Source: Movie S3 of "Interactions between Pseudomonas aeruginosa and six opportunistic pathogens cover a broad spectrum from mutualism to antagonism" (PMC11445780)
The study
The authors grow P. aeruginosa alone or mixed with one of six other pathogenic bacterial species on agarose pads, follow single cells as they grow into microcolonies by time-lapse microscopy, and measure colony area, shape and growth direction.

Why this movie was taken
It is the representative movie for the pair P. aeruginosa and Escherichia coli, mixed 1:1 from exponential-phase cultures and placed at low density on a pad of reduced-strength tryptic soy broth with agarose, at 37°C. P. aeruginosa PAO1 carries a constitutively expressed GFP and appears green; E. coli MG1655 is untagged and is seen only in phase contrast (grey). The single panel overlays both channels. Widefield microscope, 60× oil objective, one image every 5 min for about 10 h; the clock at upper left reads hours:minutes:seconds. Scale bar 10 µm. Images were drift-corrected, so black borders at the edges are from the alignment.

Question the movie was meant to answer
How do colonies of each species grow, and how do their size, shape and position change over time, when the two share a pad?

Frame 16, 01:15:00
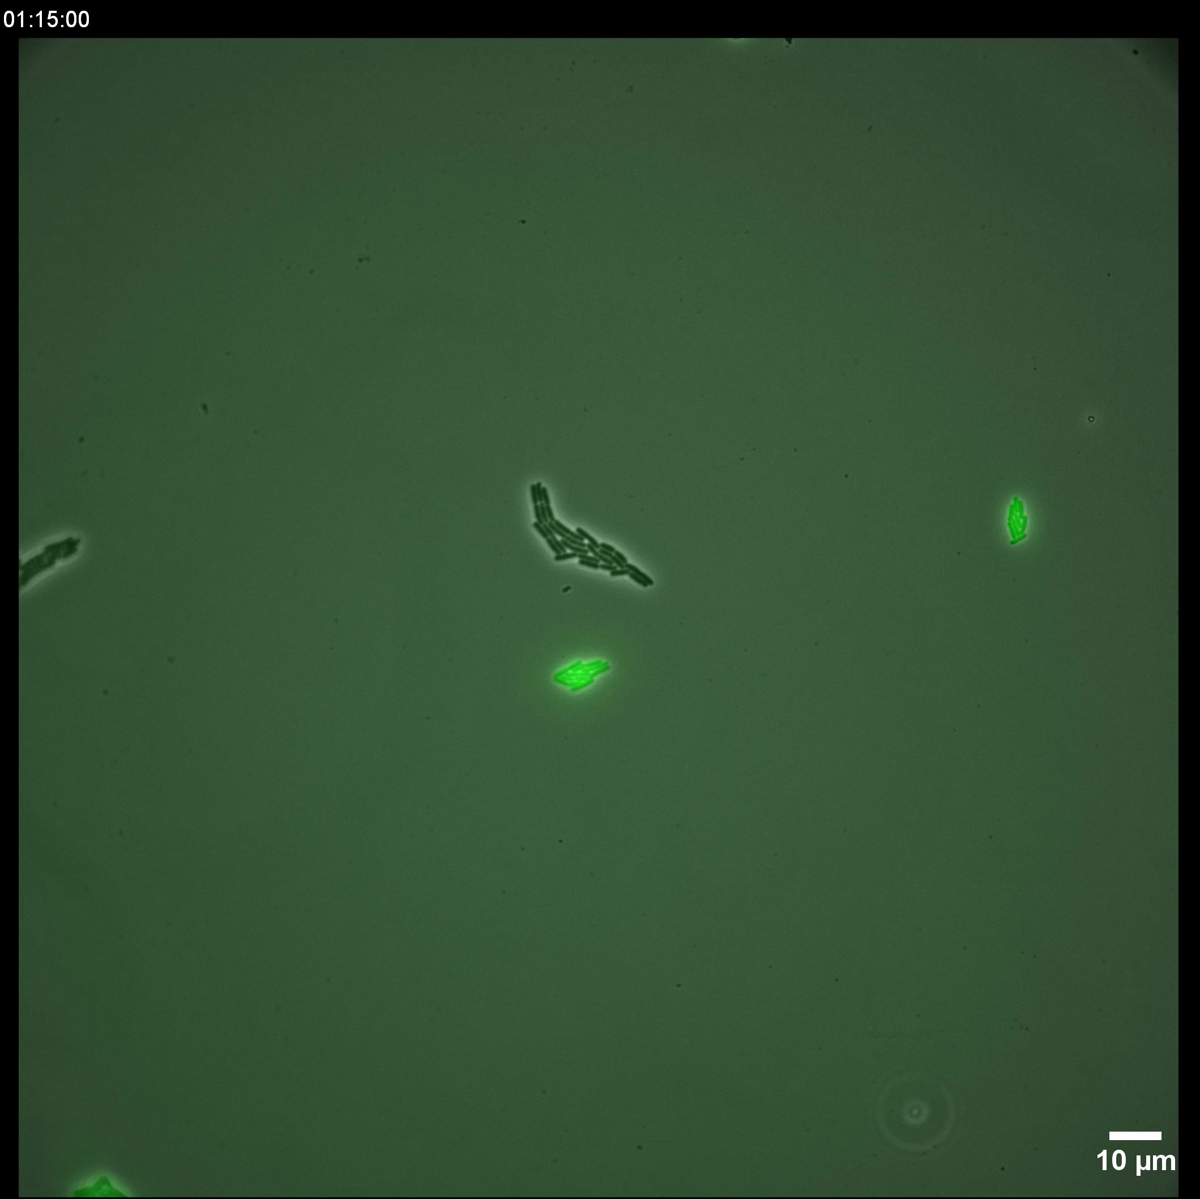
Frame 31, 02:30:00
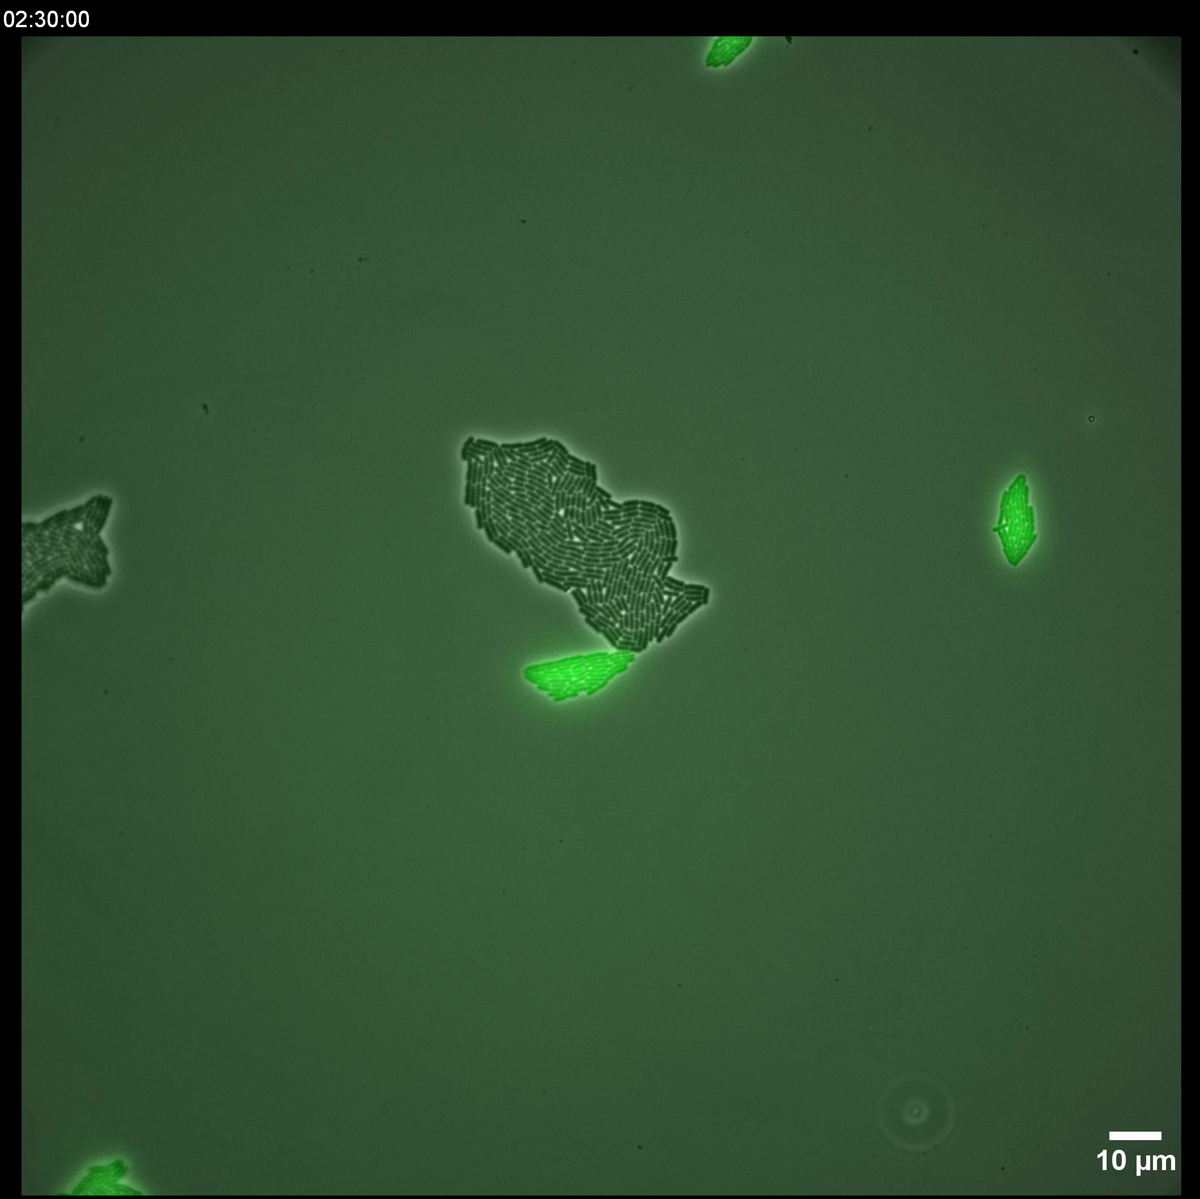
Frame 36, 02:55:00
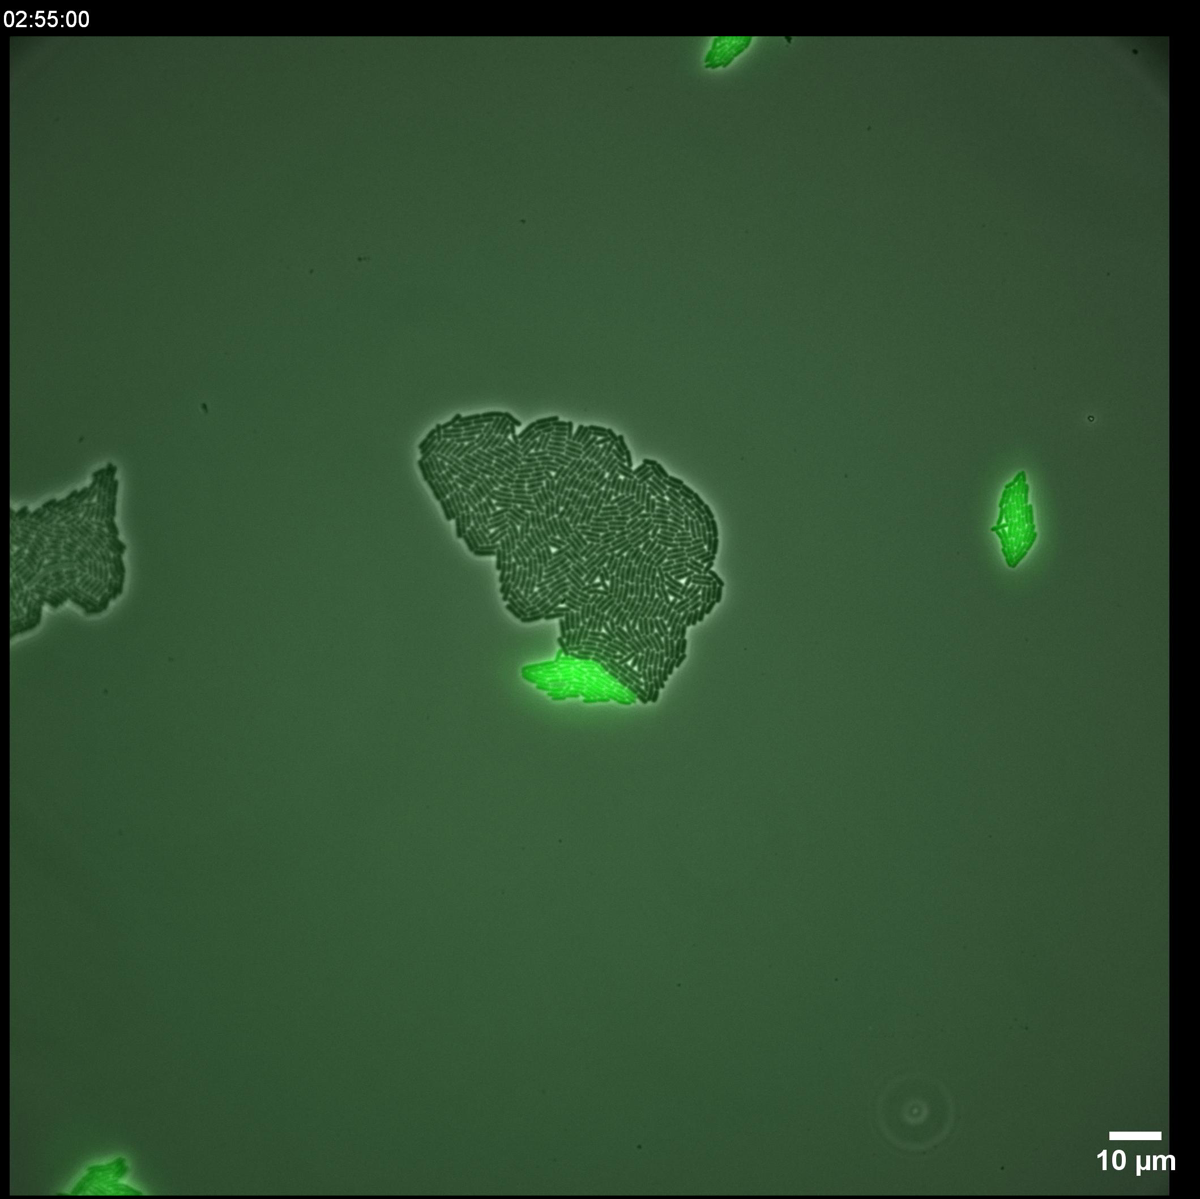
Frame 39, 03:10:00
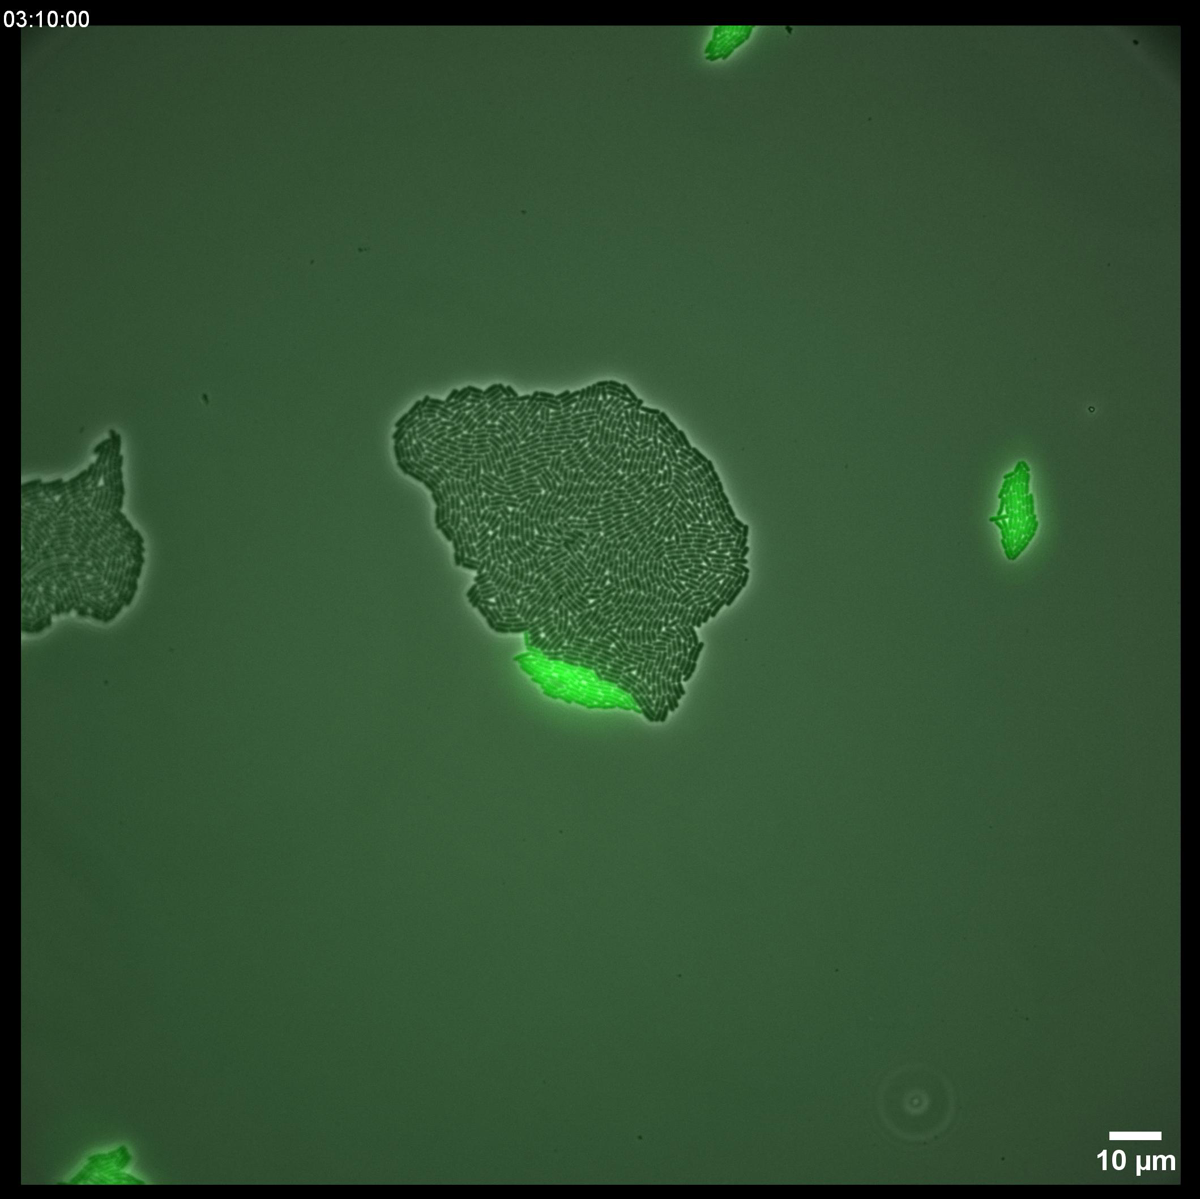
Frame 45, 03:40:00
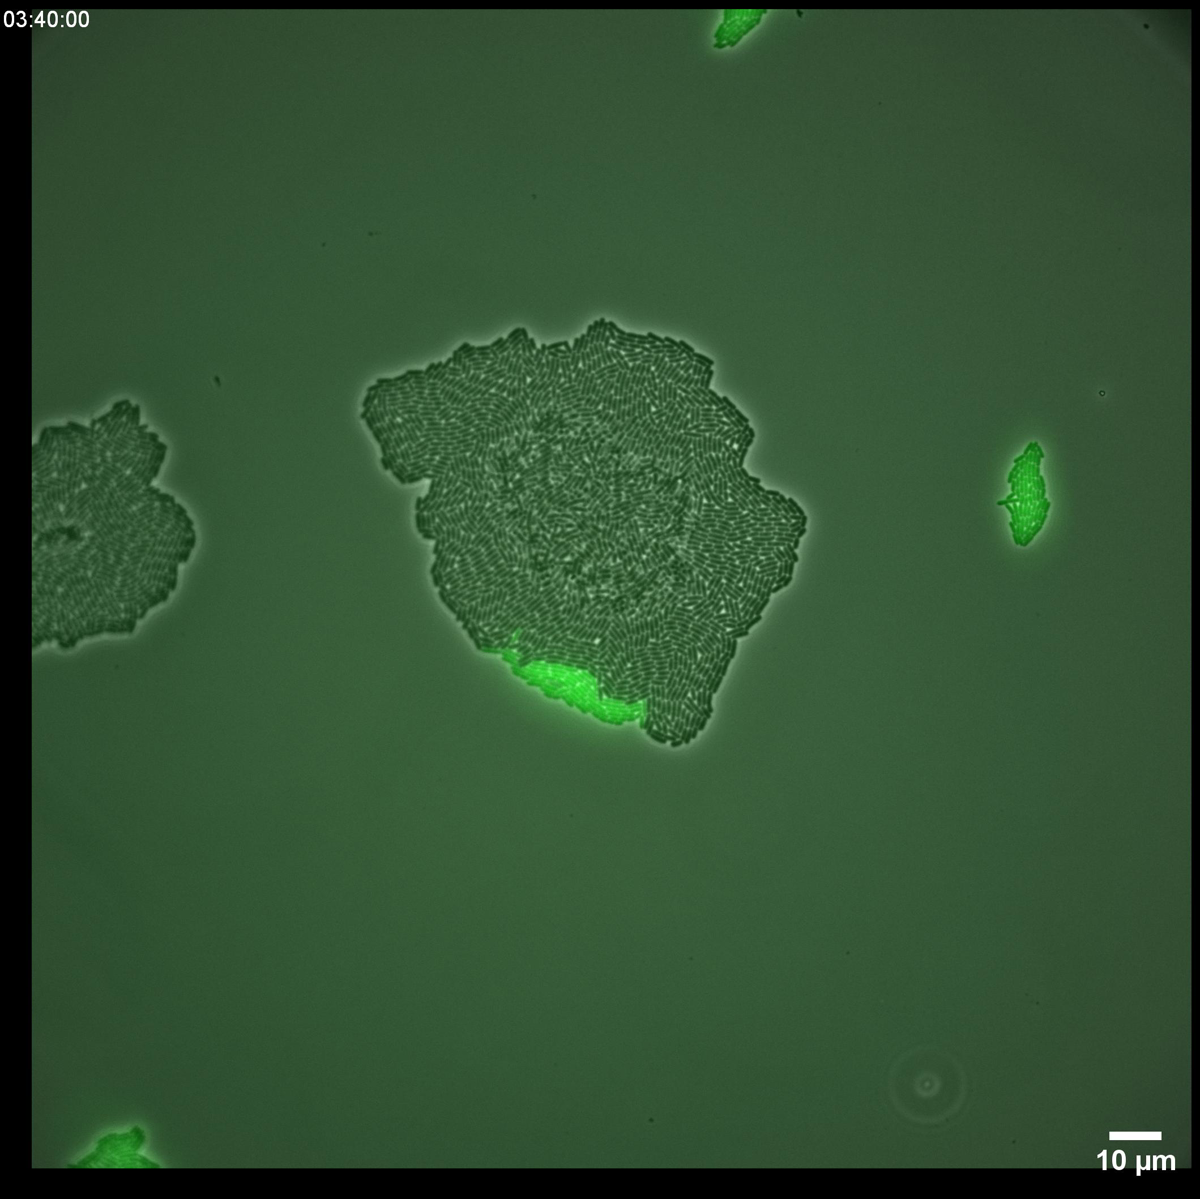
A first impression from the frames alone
P. aeruginosa stalls abruptly and simultaneously in separated colonies before touching E. coli. Seen: both colonies double about every 32 min until about 02:05 and nearly stop by 02:20. One lies next to E. coli and the other tens of micrometres away, and they differ in size and founder number. Contact with the central E. coli sheet follows only at about 02:20-02:30. Inference: the trigger is a pad-wide change to which P. aeruginosa is much more sensitive than E. coli, not contact, crowding or colony size. Established knowledge: P. aeruginosa depends largely on respiration, whereas E. coli can ferment and excretes acids. Falling oxygen, acidification, loss of a preferred nutrient or another diffusible inhibitor therefore all remain open. The sharpness, within about half a doubling, looks more like crossing a threshold than slow nutrient decline.

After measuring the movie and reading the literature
Whole pad changes at once; E. coli recovers
When P. aeruginosa shares a sealed gel pad with E. coli, all four of its separate microcolonies in view stop growing within about five minutes of one another, and in those same minutes E. coli itself falters and then recovers, as would be expected, though it was not measured, if the pad had just run out of oxygen.

The cause is untested: oxygen was never measured and no P. aeruginosa-only movie is available. The event itself is clear. In the main movie 4 of 4 P. aeruginosa colonies, two complete and two cut by the edge, break at frames 26.5-27.5, the complete ones from about 1.3/h to about 0.1/h. They differ in size, and one is about 85 um from its near neighbour, yet they stop before first contact at about frame 30. They are not perfectly simultaneous: the two complete colonies differ by about 3 min. Nor do they stop for good; growth creeps on at about 0.2/h.

The first reader missed that E. coli falters too: 2.0/h to frame 26, 0.6/h at frame 28, 1.5/h by frame 31 (one measurable colony; a noisy edge colony agrees). The pad changes for both species; what differs is who can carry on.

All 5 other movies show a P. aeruginosa break, at 01:43 (K. pneumoniae) to 04:24 (B. cenocepacia), synchronous where several colonies can be fitted (6 of 7, 3 of 3, 2 of 2, 2 of 2). So it is not specific to E. coli. K. pneumoniae dips and recovers in 3 of 3 colonies; E. faecium and S. aureus show small dips, one colony each. A. baumannii, which respires, stops in 3 of 3, and B. cenocepacia in 1 of 1. After the break total GFP freezes while P. aeruginosa area still grows, for example +66% area with +1% GFP beside B. cenocepacia; GFP needs oxygen to mature.

Running out of oxygen fits best (about 80%, inferred). A budget with assumed constants lets visible cells use 0.75-5.8 times the oxygen below them but only 2-12% of the glucose. Against it: biomass cover at the break varies sixfold, E. faecium slowed well beforehand, A. baumannii slows slightly earlier than P. aeruginosa, and channels were cut for oxygen. A nutrient shift (about 10%) and acid or toxin (about 6%) remain.

The paper reports early, pre-contact harm by E. coli but proposes pushing and secreted compounds; none of Figs 2-7 plots rates that would show the break, and the mean monoculture also slows after about 3 h. That P. aeruginosa suffers without oxygen while E. coli copes is known (PMC6727857). What is left as new is the joint event on one pad, so I score it a new case of a known kind. Decisive test: an oxygen sensor or added nitrate, with P. aeruginosa-only pads at matched biomass.

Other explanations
1. Exhaustion of a preferred nutrient with a diauxic lag: about 10%. For: a dip and recovery to a lower rate is the diauxic shape. Against: it must hit both species in the same frames in several pairs; glucose use 2-12% (calculated); GFP freezes while area more than doubles. Serine or another minor nutrient not excluded.
2. Acid or another inhibitor from the partner: about 6%. For: GFP dims, acid dims GFP; the authors favour secreted compounds; Pa resumes only slowly. Against: breaks also occur with the non-fermenters A. baumannii and B. cenocepacia, and when Pa is 70% of the biomass. Could add to oxygen loss.
3. Contact, crowding or contact killing: below 1%; isolated colonies stop too, before contact.
4. Temperature or instrument event: about 2%; both species should then recover, and break times differ by movie.
5. Segmentation, focus or threshold artefact: below 1%.
6. Light damage: about 1%; break times run from 01:43 to 04:24 under the same stated exposure.
The first reader's specific version, that Pa is far more sensitive than E. coli to one pad-wide change, stands, but its picture of an unaffected E. coli is wrong, and 'role of E. coli' is not established without a Pa-only movie.

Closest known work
NEAREST, opened: PMC11445780 (source). Same: Pa does poorly with E. coli and K. pneumoniae, early and before contact. Left as new: the synchronous break, the partner's simultaneous dip and recovery, the GFP freeze, and oxygen as the likely cause. 
Opened in passages: PMC8426923, same group's Pa/S. aureus pads with the same channels; oxygen only as a precaution in the passages returned. PMC6727857: anoxic conditioning leaves part of Pa difficult to culture, nitrate restores growth, E. coli and E. faecalis not significantly affected on the days tested; same contrast in sensitivity, but no partners on a pad and no live growth break. PMC10623331: GFP not usable in Pa without oxygen; Pa grows anaerobically with nitrate; explains the GFP freeze. 
Abstract only: PMC6783455 (E. coli metabolic products protect mice from intestinal Pa; supports rival 2), PMC4672897 (Pa antagonises E. coli; opposite direction), PMC5562313 (oxygen, acetate and glucose within E. coli colonies; model), PMC4208374 and PMC6180060 (E. coli under agarose, mechanics). Six searches of open PMC found no report of this joint event; that is not proof of absence.

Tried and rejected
Contact, crowding, focus, spliced frames and threshold artefact rejected. First phase segmentation fragmented colonies, replaced. E. coli central outline breaks open after frame 36; not used later. First S. aureus outline failed; redone as joint outline minus green, which shows a small dip but fails at frame 52 and may miss overlap. E. faecium outline fails after frame 27. Isolated K. pneumoniae colony unreliable after about frame 35. Edge-cut E. coli colony noisy. A gradient reading of the 3-min near/far difference was dropped: one pair only. A fixed-biomass threshold was tested and not supported (1.8-11% cover). GFP freeze is supporting evidence only: saturation, bleaching and halted expression are not separated.

